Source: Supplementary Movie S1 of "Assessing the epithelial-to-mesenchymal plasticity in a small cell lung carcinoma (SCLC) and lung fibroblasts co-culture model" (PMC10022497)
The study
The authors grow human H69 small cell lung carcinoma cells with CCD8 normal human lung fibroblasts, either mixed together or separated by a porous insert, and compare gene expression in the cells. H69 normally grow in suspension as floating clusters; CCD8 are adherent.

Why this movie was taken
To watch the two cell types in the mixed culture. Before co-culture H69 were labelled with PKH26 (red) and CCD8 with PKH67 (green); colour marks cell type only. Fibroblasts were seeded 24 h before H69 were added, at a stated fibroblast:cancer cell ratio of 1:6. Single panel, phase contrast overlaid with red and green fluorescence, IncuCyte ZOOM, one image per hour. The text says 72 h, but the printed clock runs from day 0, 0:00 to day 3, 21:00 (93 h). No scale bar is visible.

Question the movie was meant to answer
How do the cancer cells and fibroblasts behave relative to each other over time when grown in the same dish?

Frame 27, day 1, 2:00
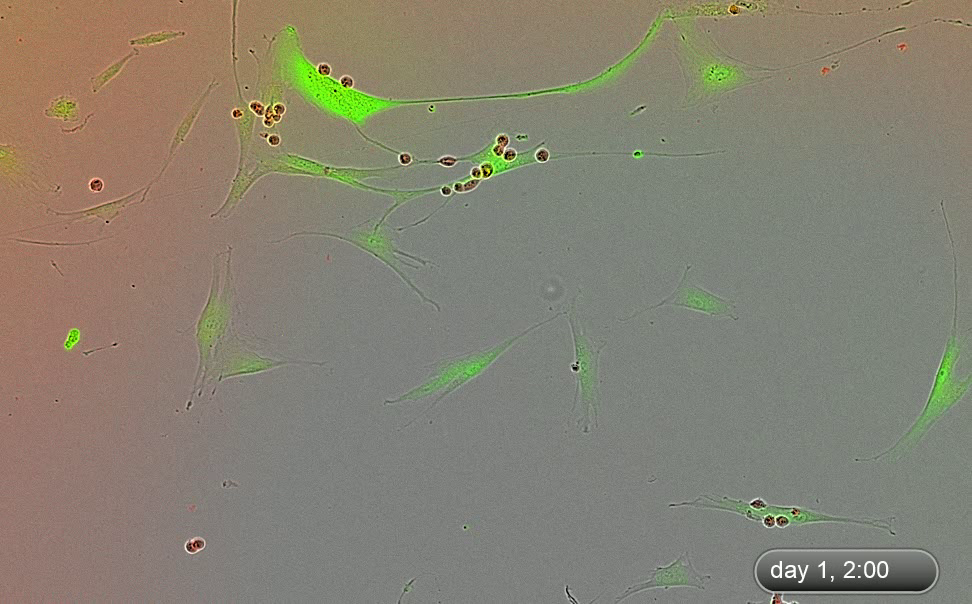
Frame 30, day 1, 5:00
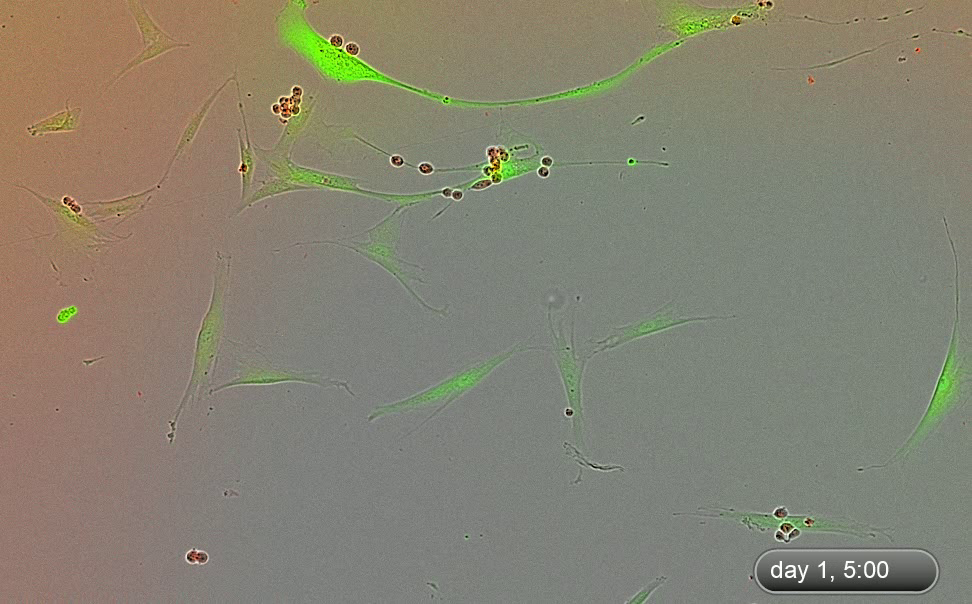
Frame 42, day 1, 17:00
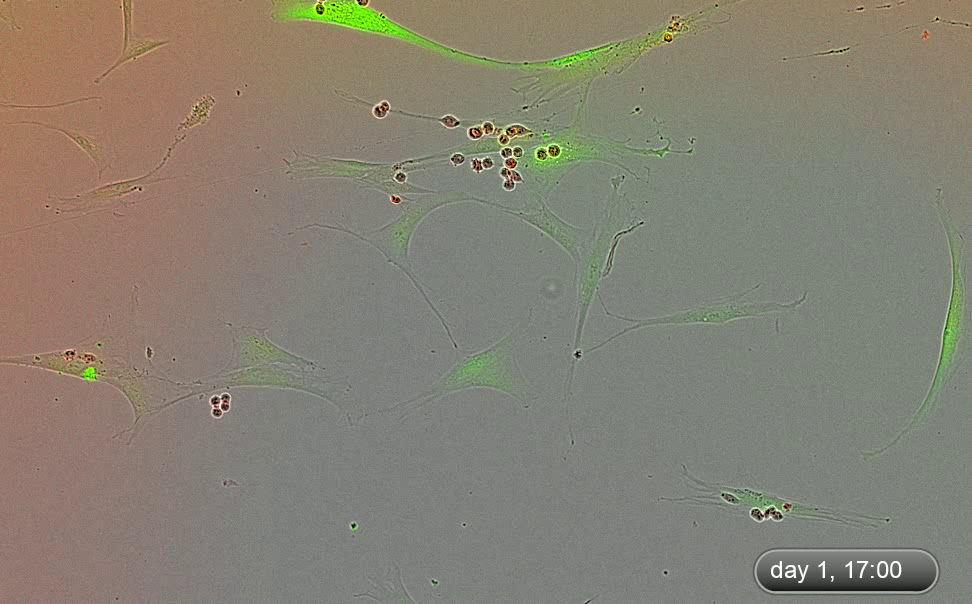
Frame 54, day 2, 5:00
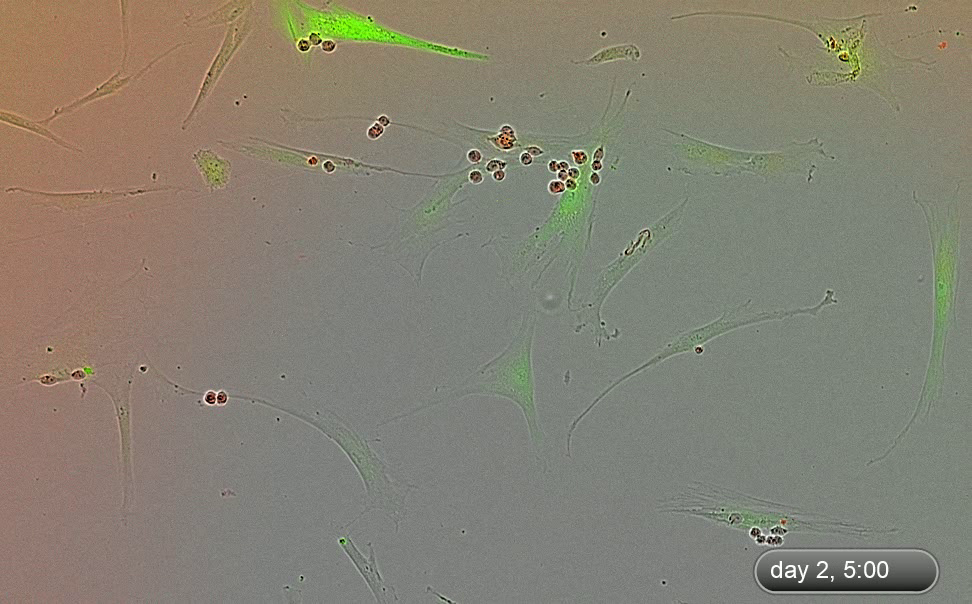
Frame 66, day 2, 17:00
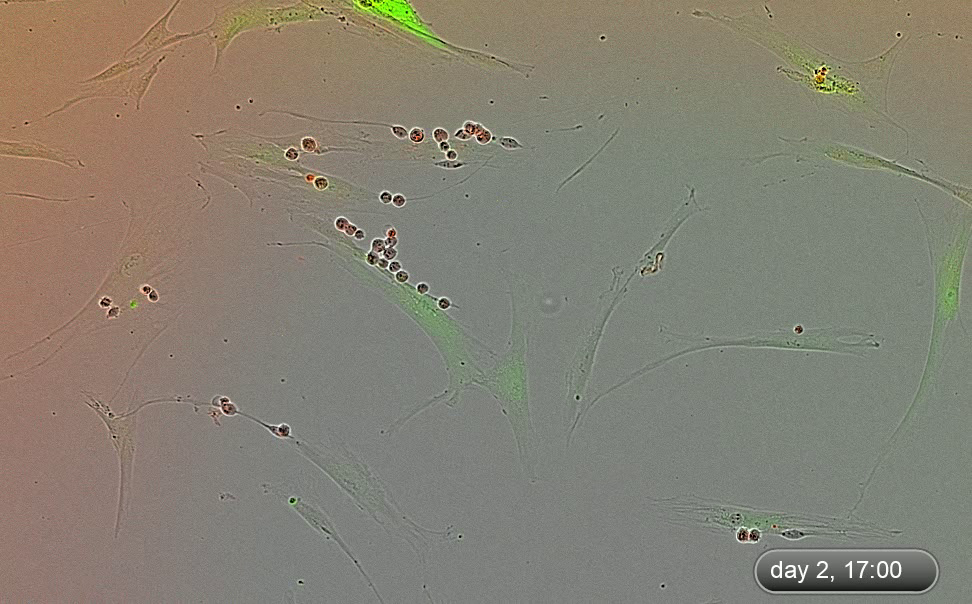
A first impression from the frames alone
A probable complete H69 cell cycle of about 35-37 h, with both sisters dividing nearly together while riding on a fibroblast. Seen: a solitary H69 cell is replaced by a touching pair around day 1, 4:00. A pair stays on the same PKH67-landmarked fibroblast, and both members become doublets between about day 2, 15:00 and 17:00. If the pair is the same throughout, its two sisters completed a cycle in about 35-37 h and divided nearly in synchrony. The fibroblast-free pair gives a rough comparison: it is already a pair by about day 0, 7:00 and becomes three then four at day 1, 12:00-16:00, so its members went at least about 29 h without dividing. This suggests that cycle times on and off a fibroblast could be measured from these data, which the study does not report. The unbroken lineage is an inference from hourly images.

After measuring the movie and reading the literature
One cancer-cell cycle timed on a fibroblast
A lung cancer cell divided as a fibroblast reached it, and its two daughters stayed on that fibroblast and both divided about 37 hours later, close to the known doubling time of this cell line, while in a second movie two sisters divided 7 hours apart.

Two tests came out badly and come first. Dye halving could not be measured, and the red signal did not rise even when two bodies visibly joined at frame 83. So the case rests on watching the cells, with area as support.

What is seen is clear. A lone H69 cell, outlined in every frame from 2 to 28, grows slowly as a single body. It becomes a touching pair between day 1, 3:00 and 4:00, in the hour a fibroblast spreads under it. In every frame until day 2, 16:00, two H69 bodies stay on that fibroblast. Both then round up, and both are doublets in the next image. Each sister took 37 h, give or take an hour. Summed area rises 1.23-fold at each event, near the 1.26 expected for division, although the two final doublets differ (1.07 and 1.40). The image jitters by a few pixels without drifting, and no frames repeat around the events.

The second movie gives one more complete lineage. A lone cell divides at frames 15-16, the pair attaches about eight hours later, and the sisters divide at 56-57 and 63-64, after 41 h and 48 h. The cycle therefore repeats in both movies, but same-hour division of sisters is 1 of 2 lineages.

The free pair in the main movie is a weak comparison. It enters already paired and its members divide at 36-37 and 40-41, giving only minimum times of 31 h and 35 h. No complete cycle off a fibroblast is available, so whether attachment changes the cycle is untested.

The timing is ordinary for this line. Parent H69 doubles in 39 h, limits 33-47 h, in standard culture; three of the four cycles fall inside and one just above. Similar sister times are well documented in leukaemia and colon cancer cells. The source paper already reports and draws H69 dividing while attached. Its remaining supplements are networks, qPCR and blots, and I found no timing in it.

One loose end: one of the two final doublets later looks like a single larger body for eight frames. A failed division is possible, but a known overlapping pair reaches the same size.

Conclusion: a real, traceable H69 cycle of ordinary length. Four cycle lengths from two lineages can be read from these movies; nothing about a fibroblast effect or general synchrony follows.

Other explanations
1. A second H69 cell joined at frame 29 (about 4%). For: a fibroblast arrives in that hour; red cannot rule it out, having failed on a known joining. Against: none is seen on the fibroblast beforehand; area is x1.23.
2. A member was swapped between frames 29 and 65 (about 3%). For: overlaps at 48 and 60, partial cover at 33-41. Against: no nearby H69 source seen in the crops, and the count stays two.
3. The right-hand frame-66 doublet was an incomplete division that re-merged into one binucleate cell (about 12%; compatible with a 37 h interval to mitosis). For: one larger body for eight frames, 75-82. Against: a known free pair reads as a single body of 255-289 px when overlapping in frames 22, 23, 25, the same size. Not resolvable here.
4. Fibroblast contact synchronises sisters or alters the cycle (under 5%). For: the same-hour division in 1 of 2 lineages. Against: a 7 h gap in the other; free-cell values (at least 31 and 35 h) are only lower bounds and overlap.

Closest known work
Nearest: PMC10022497 (source, opened): same movie, already reports division on fibroblasts, no times found. PMC2001423 (opened): H69 parent doubling time 39 h (33-47) from counts in ordinary culture, without lineages or fibroblasts.
PMC6303304 (opened): non-adherent MOLM-13 leukaemia cells, cycle 19.7 +/- 2.6 h, sister difference 2.3 +/- 2.7 h, sister correlation 0.85; other cell type, no fibroblasts.
PMC6299096 (opened): colon cancer line, sister cycle-time correlation 0.73.
PMC4496236 (opened): H69 with cancer-associated fibroblasts, counts at day 4, no single-cell timing in the passages read.
PMC8699393 (opened): lineage tracking of osteosarcoma cells with fibroblasts.
What is left as new: four individual H69 cycle lengths in fibroblast co-culture, from two lineages. No new principle.

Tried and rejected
PKH26 as a test of division against joining: abandoned, because it did not rise at a known joining (frame 83), is noisy near green material and goes negative on the green fibroblast in video 2. Lower-right fibroblast: cells overlap and the clock label hides part of it. Video 2 free group: enters at frame 13 already as two or more bodies, looks like two at 42-43 and three from about 44, number uncertain, leaves at about 64; if it is a pair, its members are at least 20 h apart, which would also speak against synchrony. Drift and repeat check first failed on a missing library, then run: position jitter, no net drift, only frames 94-95 near-identical. Searches found no H69 lineage timing on fibroblasts.

